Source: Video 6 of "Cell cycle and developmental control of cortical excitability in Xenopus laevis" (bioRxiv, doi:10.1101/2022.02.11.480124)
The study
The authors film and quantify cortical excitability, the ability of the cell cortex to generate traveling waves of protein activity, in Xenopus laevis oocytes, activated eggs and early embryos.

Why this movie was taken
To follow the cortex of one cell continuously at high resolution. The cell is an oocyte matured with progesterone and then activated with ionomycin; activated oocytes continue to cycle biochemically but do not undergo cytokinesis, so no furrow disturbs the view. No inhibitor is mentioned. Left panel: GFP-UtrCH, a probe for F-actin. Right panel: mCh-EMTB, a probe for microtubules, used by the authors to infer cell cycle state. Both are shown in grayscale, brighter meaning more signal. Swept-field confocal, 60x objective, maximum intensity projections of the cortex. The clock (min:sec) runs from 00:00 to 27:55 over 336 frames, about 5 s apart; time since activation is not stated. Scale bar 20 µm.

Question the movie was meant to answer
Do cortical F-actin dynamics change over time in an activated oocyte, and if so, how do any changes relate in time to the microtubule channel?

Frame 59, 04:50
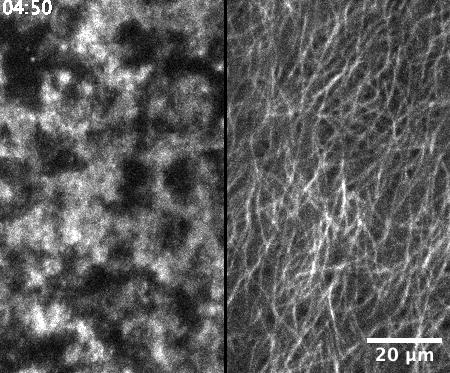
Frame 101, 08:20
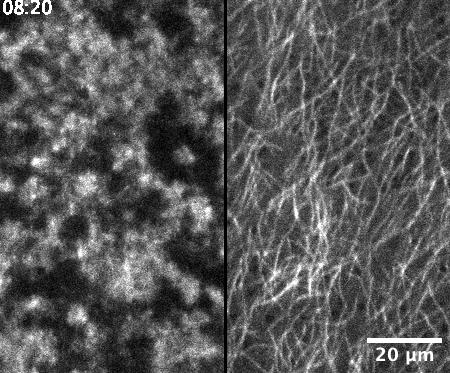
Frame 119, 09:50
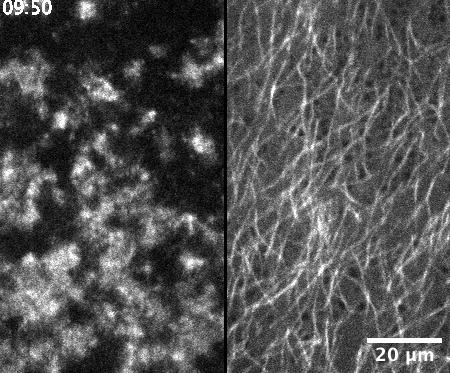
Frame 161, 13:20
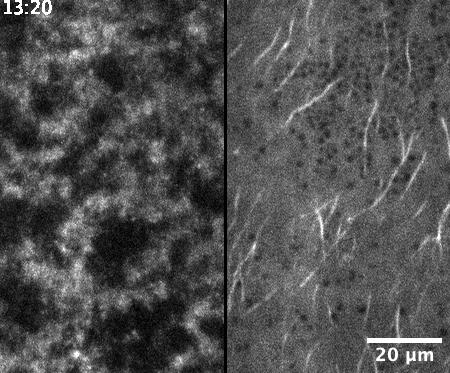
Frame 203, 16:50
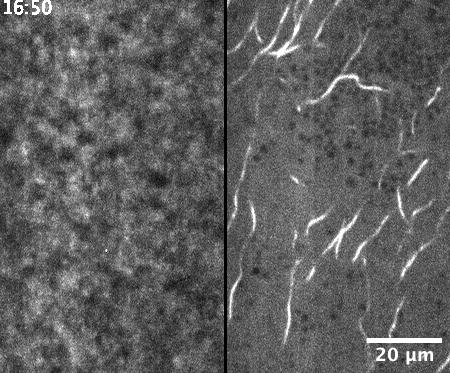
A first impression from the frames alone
A brief, extreme actin-sparse state marks M-phase entry and has no counterpart at exit. In both interphases F-actin alternates between broad sheets and gaps. From about 09:05 the cortex goes past that range: sheets break into small bright patches in mostly empty cortex (10:20, 11:10, 11:55), and then the cortex refills into a low-contrast mesh. At exit (18:20-20:40) small gaps open in the mesh and widen, and no sparse state appears. Entry and exit therefore take different routes. This argues against excitability being a simple dial that follows microtubule density, because half-depleted arrays occur on both sides with opposite actin states (sparse at 11:10, nearly full at 19:55). The inference is that an intermediate or rising Cdk1 level, or the direction of the change, strengthens inhibition or lengthens the refractory period before high Cdk1 suppresses the swings.

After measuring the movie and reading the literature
Frog egg cortex loses actin entering mitosis
As this one frog oocyte enters mitosis its surface briefly loses most of its actin and then refills, with no such gap at exit; this is real, but the authors already measured, plotted and discussed it.

Limits first: the high-resolution measurement is one mitosis of one oocyte, and no Cdk1, APC/C or Rho signal was imaged, so the mechanism is untested.

The observation holds. In interphase about a fifth of this cortex is actin-poor, never above 0.31 in the first eight minutes. From about 09:20 the sheets break up, and by 10:55 two thirds of the field is empty with small bright patches left. The cortex refills while microtubules are still disappearing, and by 16:30 it is an almost gapless mesh. At exit gaps open slowly and reach at most 0.36. At equal microtubule coverage entry and exit differ at least 39-fold. An Otsu cut agrees. Swing amplitude shows only a smooth decline, no separate event.

Repeats are good but coarse. Video 8 has a mean-actin minimum at 4 of 4 M-phases in two nocodazole embryos, and none of that kind after cycloheximide arrest. Part of each later control minimum is a slow interphase decline. Video 5 shows 3 of 3 early cycles, with the dense state following. The stage 6 embryo in Video 10 shows a weak dip, 0.14 to 0.28, so the effect should not be extended to all stages; the authors also find small cells change less. Videos 7 and 10 (right) are this same mitosis.

The best-supported reading is a burst of net actin disassembly at entry, reversed midway through M-phase. The reader was right that microtubule density is not the dial; nocodazole embryos say so more directly than the loop. The reader's inference that intermediate or rising Cdk1 strengthens inhibition is not shown: two outputs with different delays trace the same loop, and the wave period shortens through M.

The source paper, the nearest work opened, reports the main finding. Occupancy falls from about 60% to 30% at entry and rises to about 80%. Fig 3B''' plots the dip at five of five mitoses with none at exit, and Fig 3B'''' shows both states. Fig 4E' places the switch at the relaxation/contraction boundary, read by the authors as Cdk1 then APC/C activation. Fig S3 shows a dark then even band each cycle in another embryo.

Left as new are the explicit loop and an apparent 65 µm/min top-to-bottom sweep, the latter not ordered sideways and weak in microtubules. Score low: real, and already reported by its authors.

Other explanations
1) Focus shift, bleaching or display scaling: against, resolved EMTB detail, steady EMTB median, actin recovery, repeats; the sharpness index falls but so do the filaments; 0.03. 2) Ordinary interphase fluctuation: against, 0.67 versus maxima of 0.31 before and 0.36 after, 5 of 5 dips in Fig 3B'''; 0.01. 3) Microtubule loss causes actin loss: against, matched-coverage difference, actin refilling while microtubules still fall, dips in nocodazole (depolymerisation itself not visible in that movie); 0.03. 4) The first reader's direction-dependent or intermediate-Cdk1 inhibition: not excluded and not tested; two outputs following the cycle with different delays give the same loop. The wave period peaks just before M and shortens through it, which does not favour a refractory period that lengthens as Cdk1 rises; 0.1. 5) Cortical relaxation (SCWa) thinning or spreading the actin layer: coincident with the sparse state, cause and effect not separated; 0.15 as a contribution.

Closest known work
Nearest: the source preprint 10.1101/2022.02.11.480124 (opened), published as PMC9635278 (could not be opened): same finding, same cell; left over are only the explicit actin-microtubule loop and the front speed. PMC10918254 (passages read): restates that amplitude falls to a minimum midway through mitosis and that amplitude and occupancy rise at exit; calls the changes modest. PMC5636809 (passages read): starfish, Cdk1 keeps RhoA inactive and its removal starts a contraction wave; meiosis, myosin, no F-actin wave occupancy. PMC11237086 (passages read): mitosis spreads as trigger waves in Xenopus extract; no cortex. PMC9206115 (abstract only): Rho/F-actin/Ect2/RGA-3/4 circuit.

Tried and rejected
Counting Video 7 and Video 10 right as repeats: rejected, same cell and mitosis (microtubule correlation 0.70 after a 90° turn; 0.93 at half scale). The whole field of Video 10 left: contaminated later by the furrow, so the lower half was used. Skewness of Video 8 texture as a patch measure: too noisy. Video 5 contrast after about 80 min: dominated by furrows. One shared front for actin and microtubules: not supported (r 0.96 against 0.78).

